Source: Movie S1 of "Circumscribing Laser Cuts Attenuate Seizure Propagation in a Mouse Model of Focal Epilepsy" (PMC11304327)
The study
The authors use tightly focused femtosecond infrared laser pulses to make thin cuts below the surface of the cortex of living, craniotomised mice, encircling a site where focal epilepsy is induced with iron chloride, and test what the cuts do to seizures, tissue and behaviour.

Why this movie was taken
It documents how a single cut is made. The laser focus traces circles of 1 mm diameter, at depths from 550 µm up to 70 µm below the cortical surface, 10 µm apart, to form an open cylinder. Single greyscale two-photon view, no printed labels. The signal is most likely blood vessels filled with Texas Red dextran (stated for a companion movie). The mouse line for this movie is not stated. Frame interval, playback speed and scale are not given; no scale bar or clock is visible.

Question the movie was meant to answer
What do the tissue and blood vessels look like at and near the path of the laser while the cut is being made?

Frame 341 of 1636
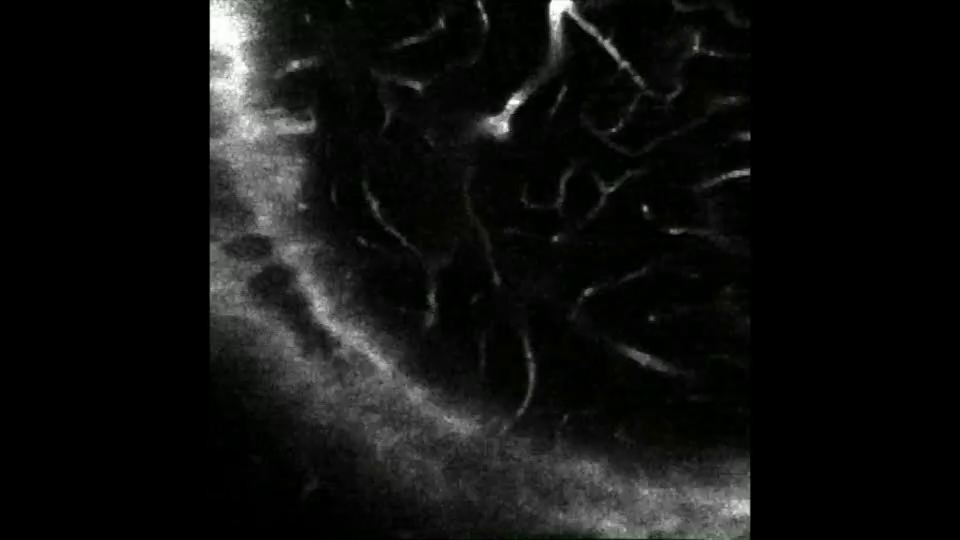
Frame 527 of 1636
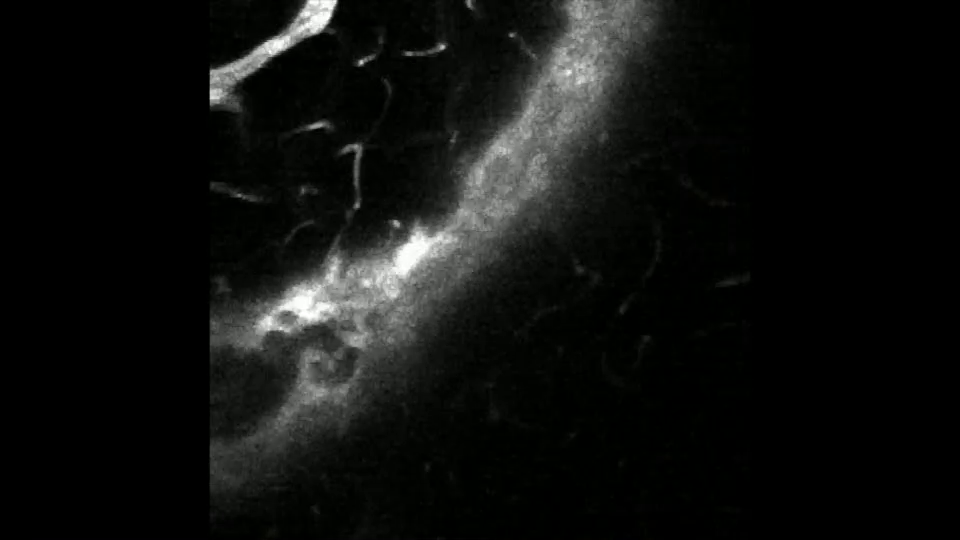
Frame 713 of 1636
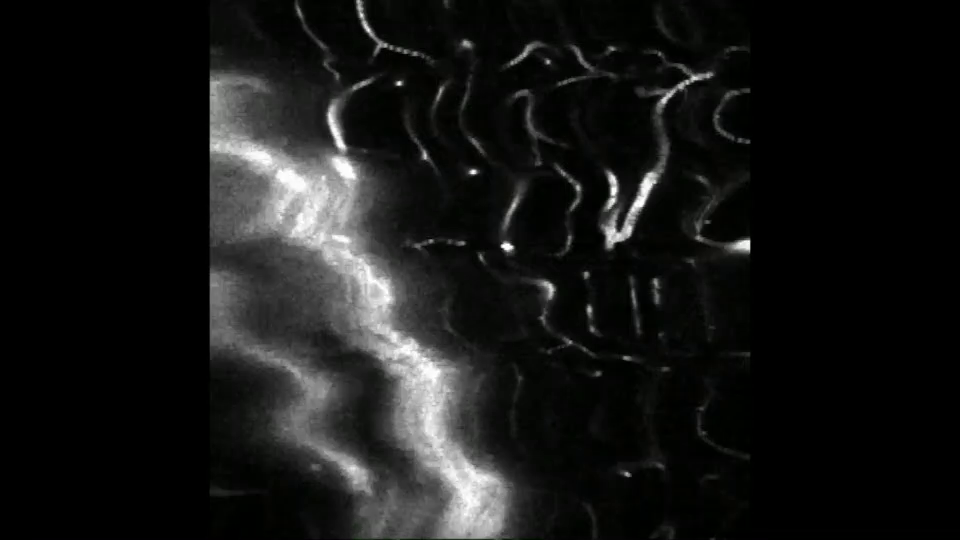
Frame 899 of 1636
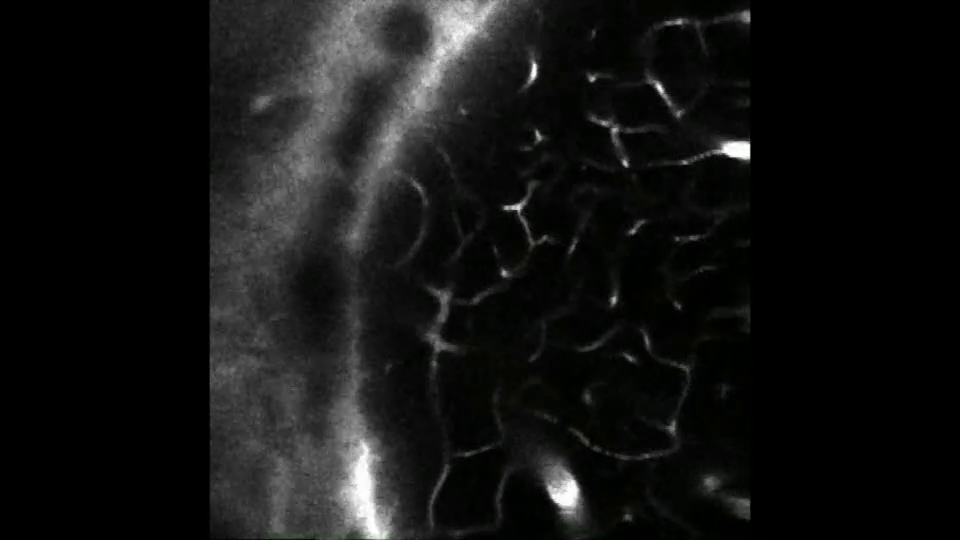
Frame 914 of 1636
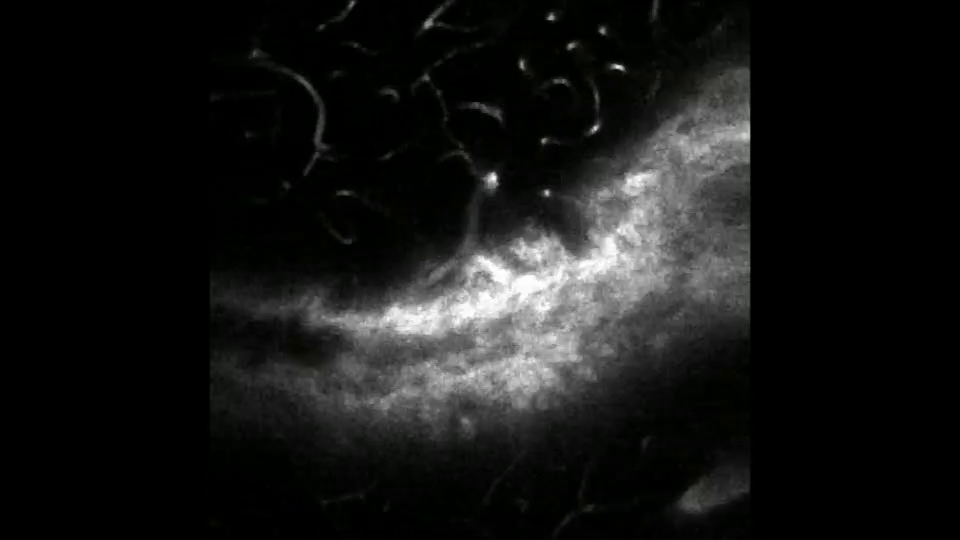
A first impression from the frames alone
The dye-free core seems to trail the travelling cut and end near the middle of the view, as a moving gas front would. Seen: judged by which side the inside of the circle lies on, each lap runs from the starting stretch through the bottom, the right-hand side and the top, then back. In many travelling views the dark core or pockets lie on the side already passed, and the slit ahead is filled with dye. At the bottom this holds in frames 341, 704, 914, 1000, 1121, 1211 and 1295; on the right in 408, 527, 619 and 915; along the top in 239, 324 and 746, with a blunt end in 239. The notes treated these as differences between sites. Inference: the end of the core marks where the laser has just worked, with new gas behind it and plasma ahead that has refilled the slit since the previous lap. If so, the unseen focus can be located indirectly, and the trailing core length divided by cutting speed gives a gas lifetime. Fixed differences between sites remain the main alternative, because contact sheets do not follow one site through a single lap.

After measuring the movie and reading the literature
Dark, probably gas-filled trail follows the cutting laser
As an unseen cutting laser circles through living mouse cortex, the slit just behind it is free of dye and the slit ahead is mostly filled with leaked blood plasma; the dark trail, probably gas, weakens over seconds and is less evident when the laser returns.

Two things could not be tested: what fills the dark core, and, in Movie 1, whether one plane refills between laps, because each lap steps up 10 um.

What is seen is firm. The femtosecond focus is invisible, but the beam joins after the scan mirrors and the stage carries the tissue round, so it should sit at one fixed image point. Slit brightness alone locates such a point in the left third of the view, not near the middle as the first reader wrote. The slit behind it has a dark core and the slit ahead is mostly filled: 226 of 235 frames, 9 against, and all 34 laps measured. The step holds in every sector of the circle and vanishes when the assumed focus is shifted 160 px or more along the slit.

Fixed tissue differences do not explain it. Pooled over laps, 38 of 38 tissue sites darken after passage. Within single laps 248 of 275 same-site pairs do, at the refitted scale. Sites are less dark again before the next pass in 259 of 271 pairs, though in a plane 10 um higher.

Movie 3 repeats it: 130 of 145 frames, 47 of 53 under stricter selection, with no step in the inactive slit. Movie 4 shows only a weak tendency, 27 of 34 sites without a sharp step. Movie 2 does not reproduce it, 152 of 255 frames, but its merged slits defeat the fit. So the claim covers Movies 1 and 3, not all cuts.

Gas is inferred from beading, round sharp pockets and slow shrinkage. Two of three pockets shrink with radius squared falling linearly over about ten seconds; the largest does not measurably shrink. Dye-free fluid or bleaching remains possible. Refilling is supported by Movie 3, where the inner slit at the same level is much less dark than a fresh cut, but a stricter subset of ten frames suggests it is incomplete. The lifetime cannot be read from trail length, since the view truncates the trail.

The nearest work I opened, PMC9643501, times residual bubbles in culture medium at 2 s, or 26 s with albumin. The source paper mentions vaporised tissue, a small cavitation bubble and plasma leakage; Figs 1, 3, 6 and 7 do not plot a trail, and the images of Figs S1 and S2 could not be viewed. What is left as new is the trail tracking the focus in living cortex: a modest new case of known physics.

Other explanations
1. Fixed site differences. For: darkness ahead varies by site, 0.24-0.64. Against: 38/38 sites and 248/275 same-lap pairs darken on passage. About 0.02 as main cause. 
2. The slit ahead is a new, plasma-stained plane 10 um above the last cut, not a refilled one. For: the depth step precedes every lap in Movie 1. Against: in Movie 3, with no depth step, the inner slit cut just before at the same level reads 0.32/0.26 against 0.54 fresh (n=44); but in the stricter subset this is only 0.39/0.37 against 0.62 (n=10), higher than the 0.33 ahead, which suggests incomplete filling. About 0.4 as a substantial contributor. 
3. Dye-free liquid, debris or bleaching instead of gas. For: would also trail the focus. Against: discrete round sharp pockets for about 10 s. The non-shrinking largest pocket does not discriminate. About 0.2. 
4. Imaging artefact (shading, scan skew, breathing jitter). Against: same sign in all travel directions, sham focus removes the step, inactive slit shows none. About 0.02.

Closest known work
Nearest: PMC9643501 (opened, passages): femtosecond breakdown in culture media leaves gas bubbles outliving the cavitation bubble, mean lifetime 0.13-0.17 s in buffer, 2.04 s in DMEM, 26.2 s with albumin. Same: residual gas for seconds, longer with protein. Left as new: a continuous trail tracking a moving focus in perfused living cortex, with plasma in the slit by the next pass. 
PMC11304327 (source, opened): names the cavitation bubble and plasma leakage, neither timed nor mapped. 
PMC9708667 (opened, passages): bubbles limit power delivery in a probe test; no trail. PMC9407625 (opened; no match for bubble or cavitation). PMC4411458, PMC10049947 (abstracts only): gas bubbles in corneal flap surgery. Earlier rodent-cortex papers of the group (Nguyen 2011, Nagappan 2018) were not found in the searches; a prior description there cannot be excluded.

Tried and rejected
Gas lifetime from trail length over speed: rejected, the view truncates the trail (still 0.47 at 420 px behind), so only a lower limit. Decay in the between-lap pause (0.69 to 0.52): confounded by the depth step within it. Slope of boundary against stage angle: weak evidence because of the search limit. Geometric fit ambiguous in scale: repeated at several scales. Movie 2 fit unreliable; whole-movie Movie 4 fit failed outside a few stretches, so one stretch was fitted separately. First laps of Movie 1 (frames 136-175): too dim, and slit largely filled with little core. Reversing the cutting direction, logged focus position and a gas-specific contrast: not available in these data.

